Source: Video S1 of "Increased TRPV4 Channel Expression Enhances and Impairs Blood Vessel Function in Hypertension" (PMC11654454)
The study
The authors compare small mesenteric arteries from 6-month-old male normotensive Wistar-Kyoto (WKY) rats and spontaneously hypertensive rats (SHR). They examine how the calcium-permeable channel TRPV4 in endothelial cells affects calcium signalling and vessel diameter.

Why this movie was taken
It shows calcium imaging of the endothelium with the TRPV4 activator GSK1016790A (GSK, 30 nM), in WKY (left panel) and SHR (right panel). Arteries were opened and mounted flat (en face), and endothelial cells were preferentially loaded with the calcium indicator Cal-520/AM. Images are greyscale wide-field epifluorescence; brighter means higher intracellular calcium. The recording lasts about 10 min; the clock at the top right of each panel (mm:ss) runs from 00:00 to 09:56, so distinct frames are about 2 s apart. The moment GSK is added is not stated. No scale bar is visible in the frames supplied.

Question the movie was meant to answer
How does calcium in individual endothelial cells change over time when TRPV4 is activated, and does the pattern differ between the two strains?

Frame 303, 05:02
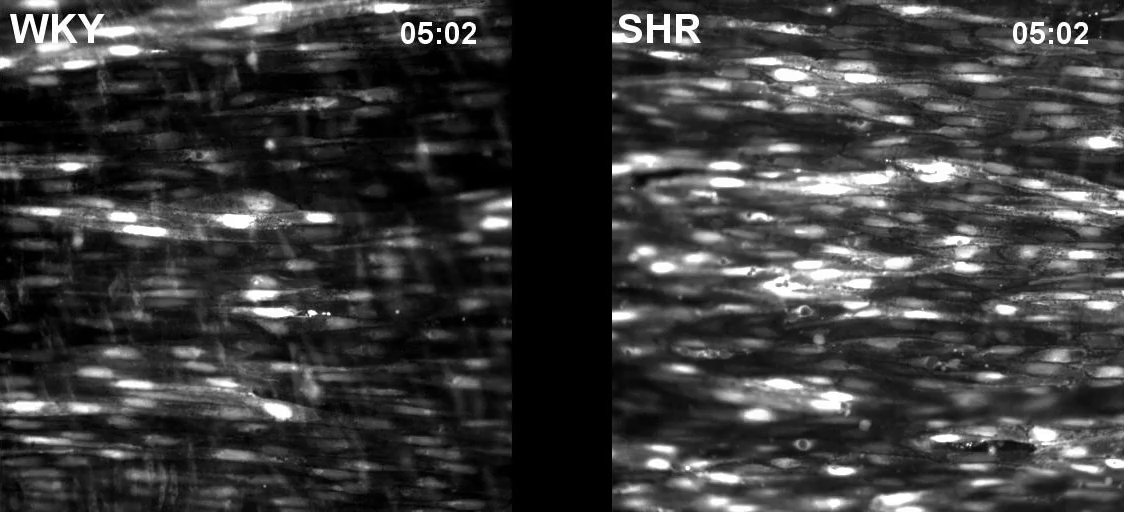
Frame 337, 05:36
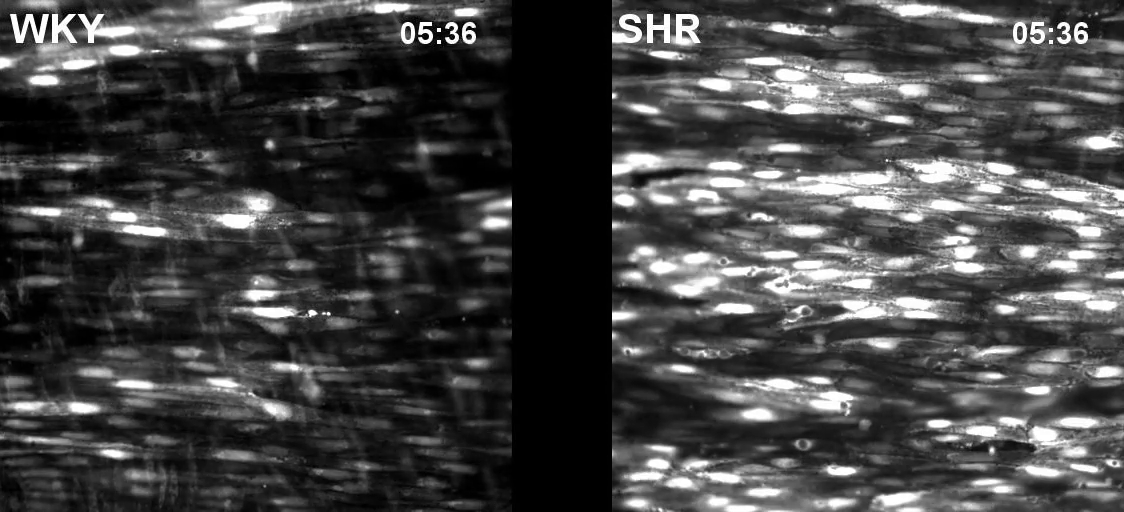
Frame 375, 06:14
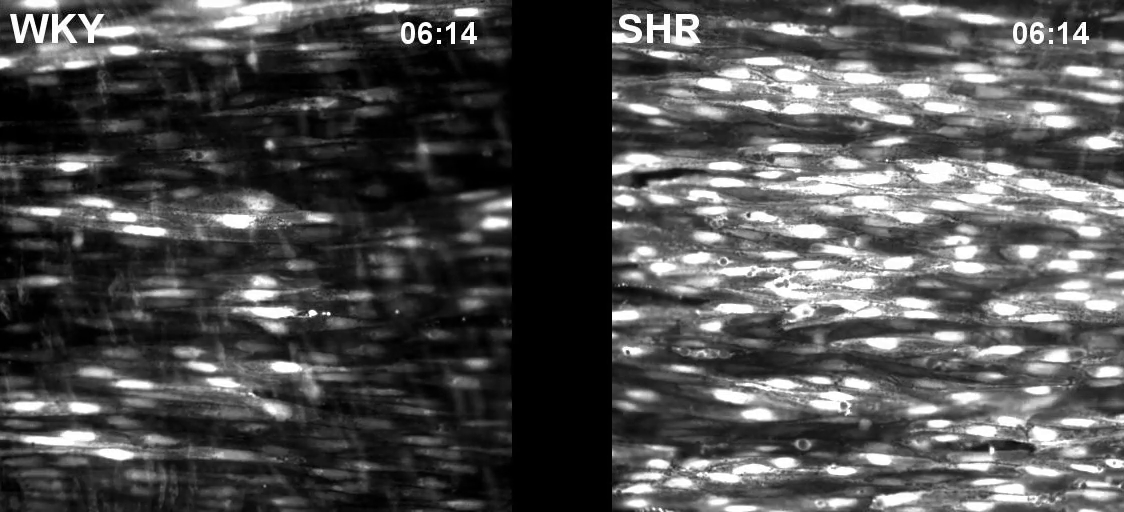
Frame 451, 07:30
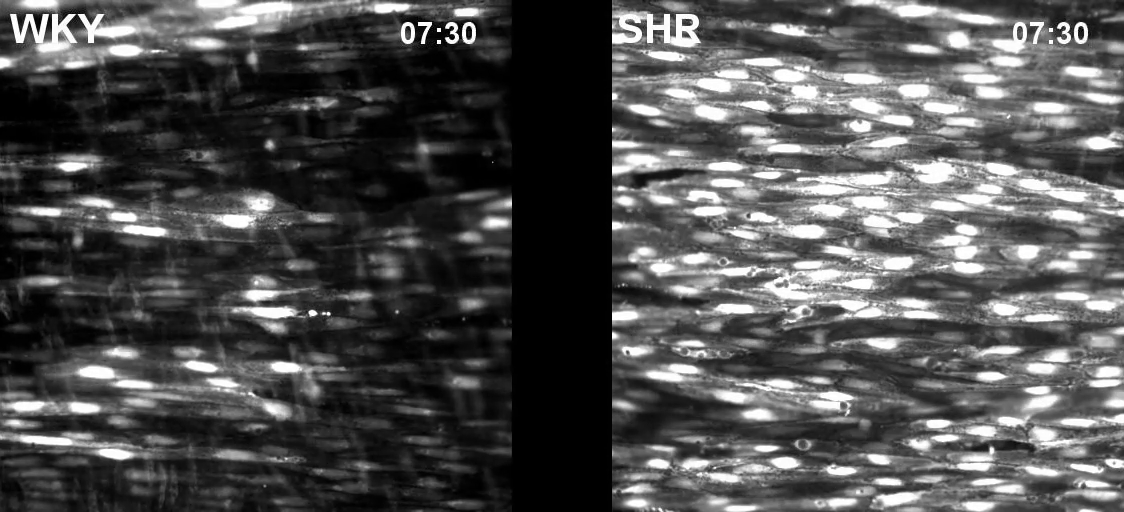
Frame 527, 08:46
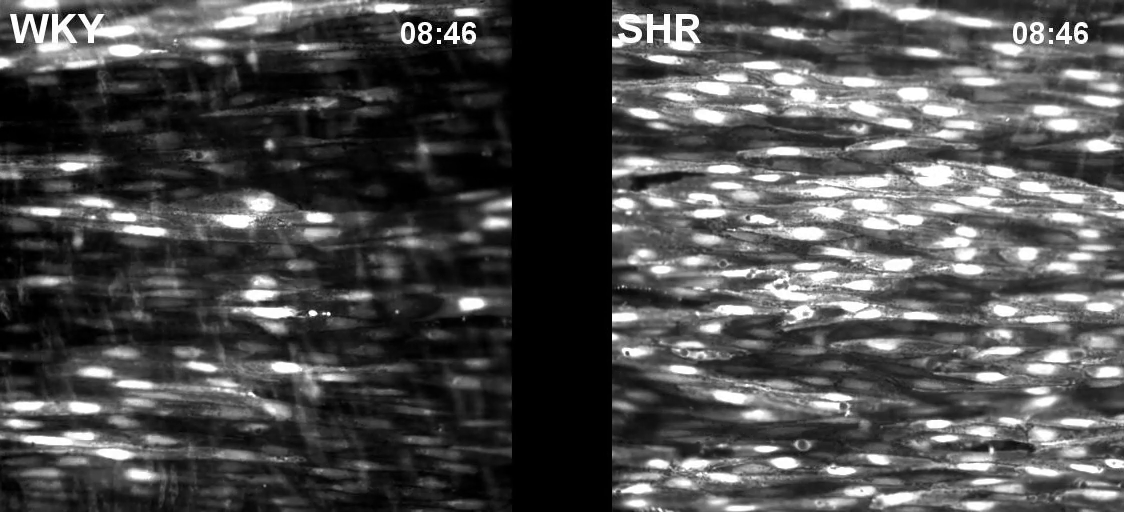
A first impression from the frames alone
The same four SHR cells fire in the same order twice along the vessel axis. Frames (earlier notes): starts at about 06:27, 06:32, 06:38 and 06:40 recur in the same cell order at 07:53, 07:57, 08:00 and 08:04. Knowledge: endothelial cells are coupled by gap junctions, and GSK-evoked intercellular waves are reported in rat mesenteric endothelium [PMC6692577]. Inference: a repeated route suggests a fixed path with a consistent initiator, either coupling or a stable gradient of refilling times. Such a path would be a local conduction line under a uniform agonist.

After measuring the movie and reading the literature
Calcium waves reuse cells but change starting point
In one hypertensive rat artery, a slow calcium wave crossed the same short row of lining cells twice, but in three other bouts (five in all) it started elsewhere, stopped short or ran partly backwards, so the row is not a one-way line with a fixed starter.

What could not be tested comes first. There is one movie, one field per strain and no blocker, so cause and generality are open. One test also went against the reader: the order in which neighbouring cells fire repeats no more than in shuffled data in the SHR field (0.53 against 0.53 and 0.49).

The events themselves are real. Under steady TRPV4 activation, four neighbours rise at frames 393, 393, 400 and 402, and again at 475, 479, 482 and 485. Plotted as position against time, each passage is a front that sweeps through one cell and on into the next, at about 11-12 pixels per second in the second. That is roughly 7-8 µm/s if the paper's scale bar applies, inside the published 5-15 µm/s for this drug and tissue.

The idea of a fixed line with a consistent initiator does not survive. The row had five bouts. Two of five carry the second, third and fourth cells in order; only one starts with the first cell. The first passage begins between the first two cells and spreads both ways. In the other three bouts the wave fires the second cell before the first and dies, runs left to right over part of the row, or starts separately at two cells. No full-length reverse passage was seen, so reversal is shown only locally.

Is it really a wave? I tested that across the whole field. When one cell fires shortly before a neighbour, the sweep inside the earlier cell points toward the later one in 166 of 229 SHR pairs and 49 of 58 WKY pairs, against about half by chance. Staggered independent clocks do not predict this. The remaining 63 SHR pairs do not fit, pairs share cells, and timing is limited to 1-2 s by interpolated frames.

Direction has some memory. Successive sweeps in a cell agree in 237 of 379 SHR and 114 of 155 WKY cases, and agreement drops to about one half at 160-400 s. That argues against a fixed cell-shape bias. Against it, the shortest SHR intervals give 7 of 16, and 100 of 183 SHR cells sweep both ways. The strain difference is not established.

The source paper's calcium Results, Figures 1-4 and supplementary legends do not analyse cell-to-cell order; supplementary figure images could not be opened. Nearest is PMC6692577, which shows a four-cell TRPV4 wave; PMC4836367 reports repeatable acetylcholine wave progression and annihilation on collision.

Verdict: real intercellular waves, a new case of a known kind. What may be new is a fading direction memory, to be checked in 10 Hz raw data from several animals.

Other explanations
1. Fixed path with a consistent initiator (the reader's): about 7%. For: B>C>D in 2 of 5 bouts with similar intervals. Against: four different starting places in five bouts (the A/B border twice, upstream of A or at its right edge, near x=230, and separate starts at D and A) and flipped sweeps in B, A and D.
2. Stable gradient of refilling times in uncoupled cells: about 5%. For: cells recur at 40-80 s intervals. Against: sweep direction predicts the next cell (166/229 SHR, 49/58 WKY); flips within a cell.
3. Chance: about 3% that the two passages are unrelated events. That the ORDER repeat is nothing beyond local co-firing is much more likely: same-order fraction 0.53 against 0.53 (circular shift, p=0.44), 0.49 (position shuffle, p=0.22) and 0.49 (+-8 frame jitter, p=0.14), and the row was hand-picked from hundreds of cells.
4. Artefact of display, drift or interpolation: under 2%.
Milder version, local direction bias that fades: consecutive sweeps agree 237 of 379 (0.63, bootstrap by cell 0.575-0.676) in SHR and 114 of 155 (0.74, 0.657-0.805) in WKY. Agreement falls with interval, from 110/167 at 20-40 s to 45/86 at 160-400 s in SHR and from 34/48 to 38/78 in WKY, which a fixed cell-shape bias would not give. Against: under 20 s SHR shows only 7/16, no formal trend test was made, and 100 of 183 SHR and 32 of 71 WKY cells sweep both ways.

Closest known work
Nearest: PMC6692577 (opened by passages). GSK-evoked waves in intact mesenteric endothelium cross cell borders, one across four cells (Movie S2), at 5-15 µm/s; abolished by IP3R blockers or GSK washout. Same agonist, tissue and speed range. Left over: successive waves on one row, and how direction changes between them; I found no such passage there.
PMC4836367 (opened by passages): ACh waves in rat carotid endothelium start from initiator ensembles, prefer the vessel axis, annihilate on collision, and show consistent initial progression on repeated activation. Differs in agonist, vessel, and repetition between applications rather than within one.
PMC12243451 (opened by passages): regenerative cell-to-cell relay after IP3 uncaging, reproducible at about 73 µm/s.
PMC9170162 (opened by passages): small-world endothelial network, reproducible pattern of responding cells.
PMC9328419 (abstract only): connexin blockers also inhibit IP3 signalling, a caveat for the proposed blocker test.

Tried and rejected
Watershed ROIs merged cells; hand boxes used for the row. First pair test contained duplicate ROIs, redone after merging (a check's version crashed). The repeated-chain test did not return the nominated row, since A-before-B fails in bout 1; it found another row (leftmost x=391, frames 392-407 and 473-492, moving right). Chains exceed circular and position nulls, but +-8 frame jitter gives p=0.03 (3 cells) and 0.12 (4 cells) from frame 230, so local co-firing explains much of it. In WKY, pair order repeat 0.61 was above jitter (p=0.01) but not clearly above circular shift (p=0.09) or position shuffle (p=0.06). Direction agreement as a static cell-shape bias was tested by interval and not favoured. My earlier wording that waves "ran backwards along that row" was too wide and is narrowed: no full reverse passage was seen. Searches gave no direct match.

